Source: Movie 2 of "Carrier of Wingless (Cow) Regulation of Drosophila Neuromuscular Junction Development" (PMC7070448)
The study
The authors remove, reduce or overexpress Cow, a secreted heparan sulfate proteoglycan that binds the Wnt ligand Wingless, in Drosophila larvae, and test what it does in the structure and function of the glutamatergic neuromuscular junction (NMJ).

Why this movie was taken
It is the knockdown example for imaging of spontaneous (unstimulated) transmission; a separate movie shows the driver-only control. It shows one muscle 4 type 1b NMJ of a dissected wandering third-instar female with cow RNAi driven in motor neurons (vglut-Gal4>UAS-cow-RNAi; SynapGCaMP6f/+). SynapGCaMP6f is a calcium sensor targeted to the postsynaptic muscle membrane; its brief local rises report single quantal release events. Spinning disk confocal, 63x, 20 Hz (50 ms exposures) for 30 s. Movies were filtered, registered, bleach corrected and converted to change in fluorescence (delta F). Single panel: false colour on dark blue, with a cyan outline, probably the NMJ area (not explained in the paper). The number at top left runs from 1 to 600 and appears to be the frame number. No colour scale or scale bar is seen in the frames supplied.

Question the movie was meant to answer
Where, how often and how strongly do spontaneous release events occur across this NMJ when cow is knocked down in motor neurons?

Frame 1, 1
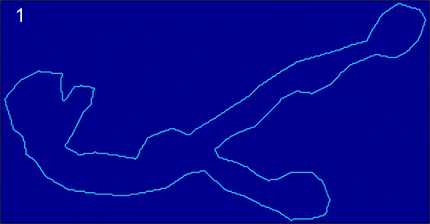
The motor neuron's type Ib terminal on muscle 4 is at rest, with no release event resolved anywhere along it in this first 50 ms frame. The outline, probably the NMJ boundary, traces a branched arbor whose arms end in rounded lobes, as expected for boutons strung along an axon terminal.

From other work, each bouton holds many active zones, where glutamate vesicles dock opposite clusters of muscle glutamate receptors. Even without an action potential, a vesicle occasionally fuses by chance. Its glutamate opens the facing receptors, which pass some calcium along with sodium, and SynapGCaMP6f in the muscle membrane should brighten locally for a few frames. The sensor therefore reports the muscle's response to presynaptic release, not calcium inside the neuron.

Here the motor neuron expresses RNAi against cow, whose secreted proteoglycan binds Wingless, a Wnt that shapes bouton growth and synapse assembly. The recording probes whether lowering neuronal Cow alters where, how often and how strongly single vesicles act.

The uniform field shows no change from baseline, so it does not mean calcium or sensor is absent. Spontaneous fusion is sparse and random, so one silent frame says nothing yet about the knockdown's effect.

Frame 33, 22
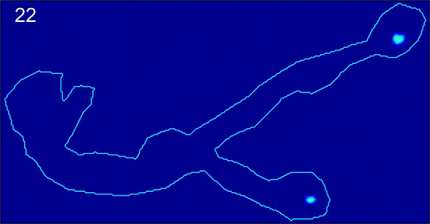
Single vesicles are now fusing at scattered sites, and the muscle answers each with its own brief calcium rise. After roughly half a second with no event seen, SynapGCaMP6f brightens at one small spot on the longer branch near the fork at clock 12, and that spot is already fading by 14. The longer branch's end bouton then responds strongly from clock 16, and by 18 two sites on the shorter branch join it, the larger in its end bouton.

By clock 22 the weakest has vanished and the other two have dimmed in place. The calcium stays beneath its own release site, probably falling as receptors close and the muscle clears it, with sensor unbinding slowing the apparent decay. From other work, this sensor's quantal signal decays with a time constant near 100 ms [PMC12224541].

An action potential would probably recruit many sites together, so these staggered onsets look like independent fusions. The differing brightness may reflect glutamate content, receptor number or time since fusion; one second cannot reveal cow's effect.

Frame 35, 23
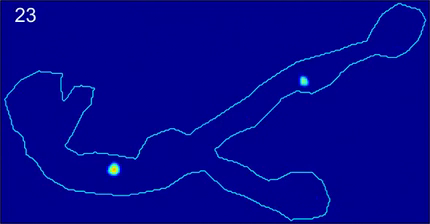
Two more vesicles have probably fused, each at a site that was silent 50 ms earlier. The muscle brightens strongly beneath the undivided stretch of the arbor beyond the fork, and more weakly beneath a swelling midway along the longer branch. Both rises take less than one frame, as expected if glutamate opens the facing receptors within milliseconds and SynapGCaMP6f then binds the incoming calcium. The new spots lie far from the earlier ones with nothing lit between, so they are separate releases and not calcium spreading through the muscle.

Both end-bouton signals, still clear at clock 22, are now gone. Calcium was already falling there, but such an abrupt, shared loss probably also reflects a filtering cut-off, so their true decay may last longer than it appears.

Release has now occurred on both branches and the undivided stretch, so spontaneous fusion is not confined to the end boutons in this knockdown terminal.

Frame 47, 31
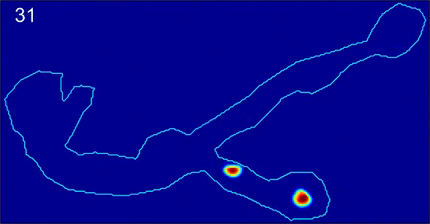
Two more vesicles have probably fused, both on the shorter branch: one just past the fork, the other in the end bouton that released at about clock 19. I can't tell whether the same active zone fired again. Before that, the muscle cleared the calcium from the previous pair: the weaker site fell silent by clock 26, the stronger by clock 27, each shrinking in place.

The new signals appear together at clock 28 and are stronger at clock 30, with dark membrane between them. The site near the fork starts weaker but climbs steeply, perhaps because its vesicle fused later in that exposure. Both have eased slightly by clock 31. These rises last beyond one frame, so my earlier "less than one frame" is not general; sensor binding or filtering may stretch them.

Shared timing on one branch could reflect a local presynaptic calcium rise, but chance is simpler. These responses are the brightest of this interval, so release strength varies widely even within this one terminal.

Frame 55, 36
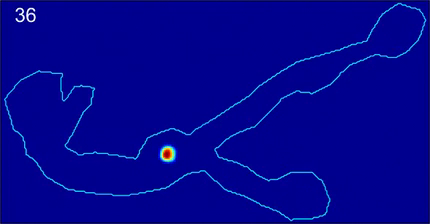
The muscle has cleared the calcium from the last two releases, and another vesicle has probably fused in the swelling just before the fork, on the undivided stretch. From clock 31 to 34 both shorter-branch spots dim steadily and shrink in place, without spreading toward each other. Their parallel decline suggests similar local clearance and sensor unbinding at both sites. The weaker one, near the fork, is lost by clock 35 and the end bouton by clock 36, so each stayed detectable for roughly 350 to 400 ms. The weaker signal disappearing first fits the filtering cut-off I suggested earlier.

The new site is silent at clock 34, strong at clock 35 and similarly strong at clock 36. This fits fast receptor opening and a sensor signal outlasting it. Dark membrane separates it from the fading spots, so independent fusion is likelier than spreading calcium.

These notes now count at least nine events in 1.8 s; only the control can show whether reduced Cow changes that rate.

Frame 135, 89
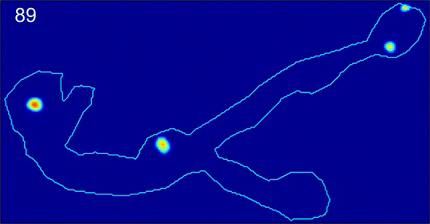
Spontaneous release continues at an uneven pace, with single fusions separated by quiet and then four sites active together. The muscle had cleared the calcium near the fork by clock 45. The shorter branch's end bouton then responds strongly from clock 51, keeps growing until about 55 and is visible to 60. This rise of about 200 ms is slower than the earlier ones and could hide a second fusion at the same or a neighbouring site. A brief fusion in the swelling before the fork follows at clock 74, then a weak one in the enlarged far end of the undivided stretch at 80.

The group begins at one site in the longer branch's end bouton at clock 86. A second site in that bouton and a different far-end site follow by 88, and the swelling by 89. That pair suggests at least two active zones can release independently within one bouton. The swelling's signal is slightly displaced from clock 36, so a neighbouring active zone probably fired.

Staggered onsets over about 150 ms, with the shorter branch silent, make chance clustering likelier than an action potential. The minimum count is now sixteen events in about 4.5 s.

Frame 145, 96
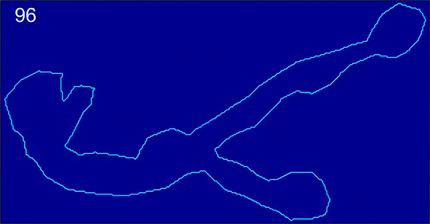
The muscle has cleared the calcium from all four releases, and no new fusion is detected, so the terminal is quiet again by clock 94 and still quiet at clock 96. At clock 90 the swelling before the fork and the inner site in the longer branch's end bouton are already dimming, while the far end of the undivided stretch briefly recovers slightly. By clock 93 only that far-end spot remains, small and weak, and 50 ms later it too is undetectable.

The far-end signal outlasts the swelling's although it began slightly earlier. Its late disappearance therefore does not mean a later fusion: it began brightest, so it took longest to fall below the filtering cut-off. The small recovery may be noise or a second, overlapping release. How long a response can be seen thus reflects its size as well as the muscle's speed of clearance.

The cluster did not trigger a visible follow-on burst, and the minimum count stays at sixteen.

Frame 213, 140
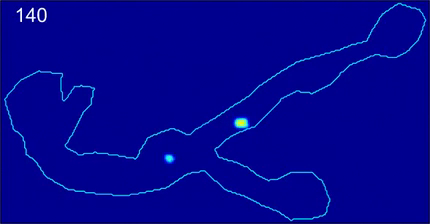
Spontaneous fusion continues in small, shifting groups. A strong, obliquely elongated response appears at clock 98 in the swelling before the fork, near its outer margin, and is cleared by 103. At clock 107 two sites on the longer branch respond, one in its end bouton and one near the fork that soon becomes very strong. A weak, narrow response at the shorter branch's end bouton follows at 109. All are gone by clock 118. A strong response begins at clock 129 at the margin of the longer branch's end bouton, and a weak one in the undivided stretch at 133.

From clock 134 the muscle responds very strongly in the longer branch near the fork, with the core at the display ceiling. By clock 140 that signal is already fading, and a weak one has appeared in the swelling.

The later near-fork signal is less than one spot width from the clock 107 site, so a neighbouring active zone probably fired. Both were about equally strong, which shows that nearby sites can each produce a very large quantal response.

Eight events bring the minimum to twenty-four in 7 s.

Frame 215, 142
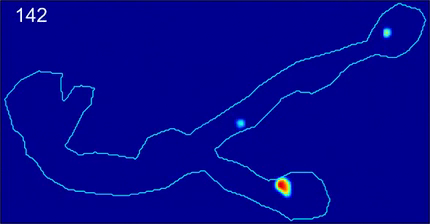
Two more vesicles have probably fused, one in each end bouton, both within the 100 ms since clock 140. The muscle responds strongly where the shorter branch widens into its end bouton and only modestly on the inner side of the longer branch's end bouton. The strong response is elongated, with its peak toward the branch and a tail into the bouton. That could be one large quantal response over a broad receptor field, or two neighbouring active zones releasing almost together, which the microscope cannot separate.

Meanwhile the muscle clears the previous pair: SynapGCaMP6f dims and shrinks in place near the fork, and the already weak signal in the swelling is lost. Both branches are active again, but most of the arbor stays dark, which still favours independent fusion over an action potential.

Counting the elongated response once, the minimum is twenty-six events in 7.1 s.

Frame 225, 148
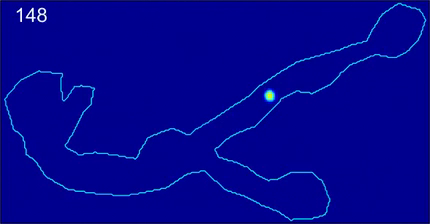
Another vesicle has probably fused in the longer branch, beyond the near-fork sites, and the muscle is already clearing the calcium it let in. The branch is dark there at clock 144, but by clock 146 SynapGCaMP6f reports a strong, compact response, though smaller in extent than the largest near-fork ones. It then dims and shrinks in place over the next 100 ms, as expected if the receptors have closed and calcium is being removed locally.

The large response in the shorter branch's end bouton declines from clock 143 and is undetectable by clock 148. It contracts to a single spot between its former peak and tail. That neither shows a second active zone nor rules one out, since close neighbours would blur together.

The fading signal near the fork and the weak one in the longer branch's end bouton were lost by clock 143. The latter was detectable for under 150 ms, so small releases are the ones most easily missed by this filtered readout.

The minimum is now twenty-seven events in 7.4 s.

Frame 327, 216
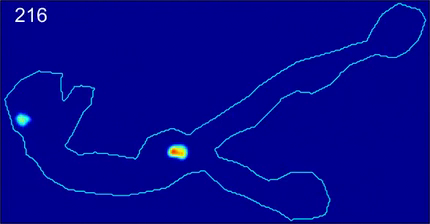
Release slows after clock 162, then resumes with a run that includes the largest response so far. At clock 155 the muscle responds very strongly less than one spot width farther along the longer branch than at clock 148. The earlier signal was fading and this one is stronger, so a neighbouring active zone probably released rather than calcium drifting. A weak, brief fusion follows farther out on that branch at 162. The whole arbor is then dark for about 1.8 s, a long gap but one that random release at about three events per second can produce.

A strong response appears in the longer branch's end bouton at clock 199, and a faint one in the swelling at 206. From clock 209 the outer margin of the undivided stretch's far end gives a response that reaches the display ceiling and spreads over more membrane than any before it. It is already fading when the swelling responds from clock 214. By 216 the far-end spot is weak only because it is nearly cleared.

The swelling's response is elongated, so near-simultaneous release from two close active zones is plausible, though one broad quantal response would look similar. Counting it once, the minimum is thirty-three events in 10.8 s.

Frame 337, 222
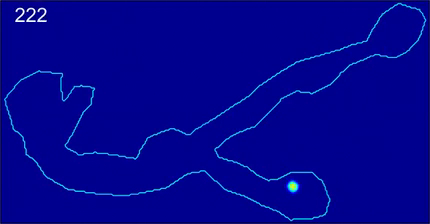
Another vesicle has probably fused in the shorter branch's end bouton, while the muscle clears the calcium left by the previous two releases. The last of the large far-end response is lost by clock 218. The swelling's elongated response holds nearly steady to clock 217, then falls steeply and is lost by clock 222. It contracts in place to one small spot, so its decay does not separate one release site from two.

SynapGCaMP6f is dark in the end bouton at clock 220, strong at clock 221 and already dimmer at clock 222, which fits a brief receptor opening followed by local removal. This response is compact and round despite a peak nearly as strong as the swelling's. Brightness alone therefore may not explain the swelling's elongation, which mildly favours a broader receptor field or two neighbouring active zones there.

The minimum is now thirty-four events in 11.1 s.

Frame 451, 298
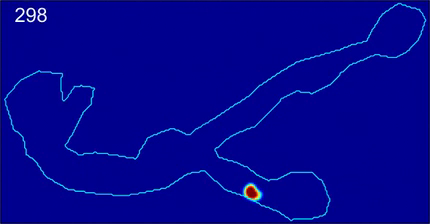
Vesicles keep fusing at the same pace over these 3.8 s, about three per second, with twelve releases spread over both branches and the undivided stretch. The swelling before the fork responds strongly at clock 224 and the shorter branch's end bouton at 228. Weak, brief fusions follow at the bend of the undivided stretch at 232 and in a small side lobe of its far end at 245. At about clock 255 the shorter branch and the longer branch's end bouton respond almost together, and the shorter branch's end bouton again, weakly, at 265.

SynapGCaMP6f then reports moderately strong to strong responses in the longer branch near the fork at clock 270, in that branch's end bouton at 279 and in the undivided stretch at 290, with a moderate far-end one at 292.

From clock 296 the muscle responds very strongly along one margin of the shorter branch, just before its end bouton. By 298 its core reaches the top of the display range, so its true peak may be underestimated. Its slightly lopsided shape could reflect two neighbouring active zones or one large quantal response.

The minimum is now forty-six events in 14.9 s, with no sign of vesicle depletion.

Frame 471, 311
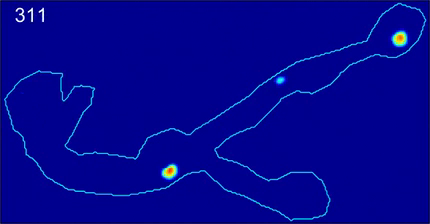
Vesicles continue to fuse one after another across the whole arbor, and the muscle answers four new releases within about 0.6 s. SynapGCaMP6f reports a very strong response in the far end of the undivided stretch by clock 301, then others midway along the longer branch by 307, in that branch's end bouton by 308 and just before the fork by 311. Their onsets are staggered and skip between distant sites, with dark membrane between them. This argues against both an action potential and a spreading calcium wave.

The site just before the fork is almost exactly where the swelling responded at clock 98, again obliquely elongated, so the same active zone may have fired twice.

The muscle meanwhile clears each response in place. The large shorter-branch signal holds until clock 299, then falls steeply and is gone by 307. It shrinks to one small spot, so its lopsided shape still does not reveal one or two active zones.

The minimum is now fifty events in 15.5 s.

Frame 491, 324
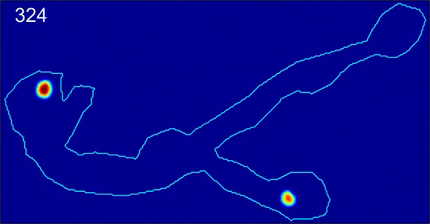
The terminal falls briefly quiet, then two vesicles probably fuse within the same 50 ms at opposite ends of the arbor. SynapGCaMP6f detects nothing at clocks 320 and 323. At clock 324 it reports a very strong response in the far end of the undivided stretch and a slightly weaker one in the shorter branch's end bouton.

The rest of the arbor stays dark, so an action potential is unlikely. At the counted rate of about three events per second, an occasional shared frame is expected by chance.

Meanwhile, the response just before the fork grows from clock 311 to 312, so its vesicle may have fused late in the earlier exposure, or sensor binding lagged. The muscle then clears it in place: it is dimmer by clock 315, weak by 317 and gone by 320. Its oblique elongation persists as it fades. A similar shape at the same place at clock 98 favours a fixed, elongated receptor field over a chance coincidence of two active zones.

The minimum is now fifty-two events in 16.2 s.

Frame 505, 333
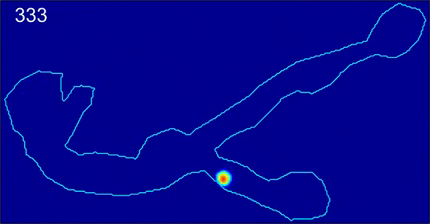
Another vesicle has probably fused on the shorter branch just past the fork, giving one of the strongest muscle responses so far. The site is dark at clock 325, and by clock 328 its core fills the top of the display range, so the true peak is hidden. The lit area has already shrunk by clock 331 although its core is still at that ceiling, so the muscle was probably clearing calcium before the brightness visibly fell. By clock 333 only a compact, moderate spot remains. One large quantal response, or nearly simultaneous release from close active zones, could explain this size, and the single shrinking spot does not separate them.

The previous pair holds steady or rises slightly to clock 325, then fades together in place and is gone by clock 331. The new release began while both were still detectable, but dark membrane between them makes calcium spread unlikely.

The minimum is now fifty-three events in 16.7 s.

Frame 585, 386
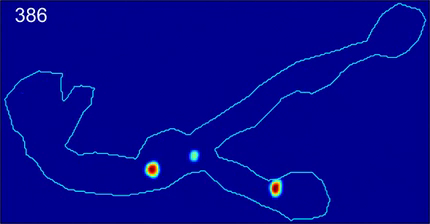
Vesicles keep fusing as scattered single releases, with one quiet stretch and then three sites active together. From clock 338 SynapGCaMP6f reports a very strong response well along the longer branch, its core at the display ceiling, cleared by about 347. The swelling before the fork then responds just as strongly from 348, fading to a weak spot by 352. Two faint fusions follow at about 356, in the swelling and just past the fork on the shorter branch. After about one second of darkness, weak ones appear in the shorter branch's end bouton at 377 and in the swelling at 382.

The base of the swelling then responds very strongly from clock 383. At 386 it is joined by a strong response at the shorter branch's end-bouton entrance and a weak one at the fork. The swelling and entrance sites lie most of a spot width or more from the preceding spots in the same regions, so different active zones probably released.

The longer branch and far end stay dark at 386, so independent fusion remains likelier than an action potential. The minimum is now sixty-two events in 19.3 s.

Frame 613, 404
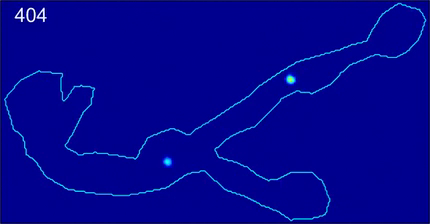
Vesicles keep fusing independently, with each postsynaptic response following its own time course. The swelling's response falls steeply by clock 389. The weak fork signal is stronger at 387 and dimmer at 389, so its vesicle fused close to clock 386; both are gone by 391. The shorter-branch response also peaks at 387, at the display ceiling, then shrinks and is gone by 395.

Another vesicle has probably fused near the tip of the longer branch's end bouton. SynapGCaMP6f is dark there at clock 389, rises to a first peak at 391, dips at 393 and rises to a larger peak at 394 before fading out by 402. A dip followed by a stronger rise is hard to explain by slow decay, so a second fusion at the same or a very close site is likely. The response stays visible for about 550 ms, longer than a usual single event.

After a brief quiet moment, weak responses appear midway along the longer branch at clock 403 and at a different site in the swelling at 404. Counting the end-bouton response once, the minimum is sixty-five events in 20.2 s.

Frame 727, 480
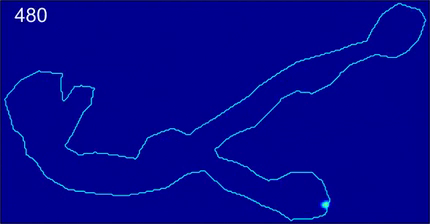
Vesicles continue to fuse as scattered single releases at an undiminished pace, twelve in 3.8 s. The weak pair from clock 404 fades, and the arbor is dark until 422. The swelling before the fork then responds strongly, with two brief fusions on the longer branch, in its end bouton at 422 and partway along it at 423. From clock 428 SynapGCaMP6f reports a very strong response at the base of the swelling, its core at the display ceiling, so the true peak is hidden. Strong responses follow midway along the longer branch at 432 and at the bend toward the far end at 437, with a weak one in the longer branch's end bouton at 441.

Smaller releases come next: on the longer branch at 447 and 457, in the shorter branch's end bouton at 461 and on the longer branch again at 474. A weak spot appears at the outer margin of the shorter branch's end bouton by 480. It may look small partly because it is cut off at the outline.

The gaps between these events are those expected of random release, with no sign of vesicle depletion. The minimum is now seventy-seven events in 24 s.

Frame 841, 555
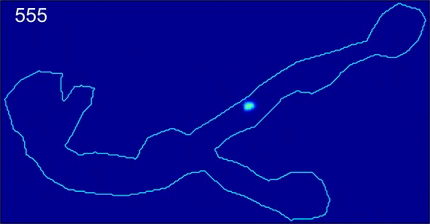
Vesicles are still fusing singly at this terminal, nine in 3.8 s, mostly with weak to moderate responses. A faint one appears in the shorter branch's end bouton at clock 493. After about a second of quiet, the longer branch responds at 514 and the swelling before the fork at 526. SynapGCaMP6f then reports a moderate response on the inner side of the longer branch near the fork at 530, another in the swelling at 538 and one in the shorter branch's end bouton at 542. At 550 to 551 three sites on the longer branch are briefly active: its end bouton, a point near the fork and a stronger one near the outer margin, which is still fading at 555.

The swelling's response at 538 lies where it responded at clocks 98 and 311, and it is again obliquely elongated. The same active zone, or a tight group, has probably released three times. From other work, the most active wild-type Ib synapses release spontaneously about once per 16 s [PMC8752601], so three in 30 s at one busy site is plausible.

The minimum is now eighty-six events in 27.8 s; the rate over this stretch is somewhat lower but within chance.

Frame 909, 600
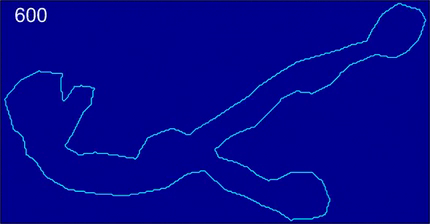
Spontaneous release ends the recording sparsely, with two more fusions in the longer branch's end bouton. The muscle has cleared the calcium from the longer branch by clock 563, and the arbor stays silent until 575. SynapGCaMP6f then reports a strong, compact response near the entrance of that end bouton, gone by 584. A second, at the bouton's tip, rises by clock 595 and fades by 599, so the arbor is dark at 600. The tip site lies close to the one active at clocks 390 to 400, so the same or a neighbouring active zone probably released again. At about three events per second, these gaps of under one second are ordinary chance and need no vesicle depletion.

The minimum is now eighty-eight events in 30 s, about 2.9 per second. In this knockdown terminal, single vesicles fuse at many sites on both branches and the undivided stretch, with muscle responses ranging from barely detectable to the display ceiling. Whether reduced neuronal Cow changed the rate or strength needs comparison with driver-only controls across many NMJs.

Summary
The motor neuron releases glutamate spontaneously, one vesicle at a time, at many sites along this type Ib terminal. From other work, glutamate opens the facing muscle receptors, and the calcium entering with sodium brightens SynapGCaMP6f locally. The terminal was silent at first (clock 1). The first response appeared at clock 12 (0.6 s), and scattered fusions continued to clock 595 (29.8 s). Most responses rose within 100 ms and faded in place. Weak ones were visible for about 0.1 s and strong ones mostly for 0.25 to 0.5 s, probably as receptors closed and the muscle cleared calcium, with filtering and the sensor's own decay (about 100 ms in other work [PMC12224541]) shaping the time course. No calcium wave crossed the arbor. Release alternated between quiet periods, the longest 1.8 s (after clock 162), and small groups, such as four sites between 86 and 89 and staggered releases at 301 to 311. Most of the arbor stayed dark even then, which favours independent fusion over action potentials. The arbor was dark at clock 600.

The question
The movie largely answers this for one NMJ. Where: release occurred in both end boutons, along both branches and in the undivided stretch, but not evenly. How often: at least eighty-eight events in 30 s, about 2.9 per second across the arbor, with no lasting slowdown; brief or overlapping events may still be missed. How strongly: responses ranged from barely detectable (206, 356) to the display ceiling (109, 209, 328, 383), about nineteen reaching or nearly reaching it. Without a colour scale they can only be ranked. Counted the same way, the driver-only control movie shows about forty-four events, half as many, with few weak ones. That agrees with more spontaneous release after cow knockdown but does not show it: each condition is one NMJ, their scales are not given, and the control's weakest visible signals sit higher on its colour range, so the display cut-offs differ. Replicate NMJs on one intensity scale and confirmed knockdown are needed.

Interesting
1. Release is concentrated. The swelling before the fork and the two end boutons hold about a third of the outlined area but gave about fifty of the eighty-eight events, while the undivided stretch beyond the swelling, with over a third of the area, gave twelve. These regions may hold more or busier active zones, or lie better in focus. The unevenness is fairly certain, the cause not. Map every event onto Bruchpilot-labelled active zones and compare rates per zone.

2. One site in the swelling responded three times (98, 311, 538) at almost the same position, each time elongated along nearly the same oblique direction. Two zones coinciding by chance would be unlikely to repeat this, so a fixed elongated receptor field or a synapse seen obliquely is likelier there. Other elongated responses (142, 216) were not repeated so clearly. Fit raw data with the point spread function, then stain the same NMJ for Bruchpilot and glutamate receptors.

3. Clusters and gaps look random: intervals between events vary as much as their mean, as a Poisson process predicts, so the groups at 86 to 89 and 324 need no shared presynaptic calcium signal. One terminal and 30 s cannot exclude weak coupling. Repeat with longer recordings, in tetrodotoxin and with a presynaptic calcium sensor.

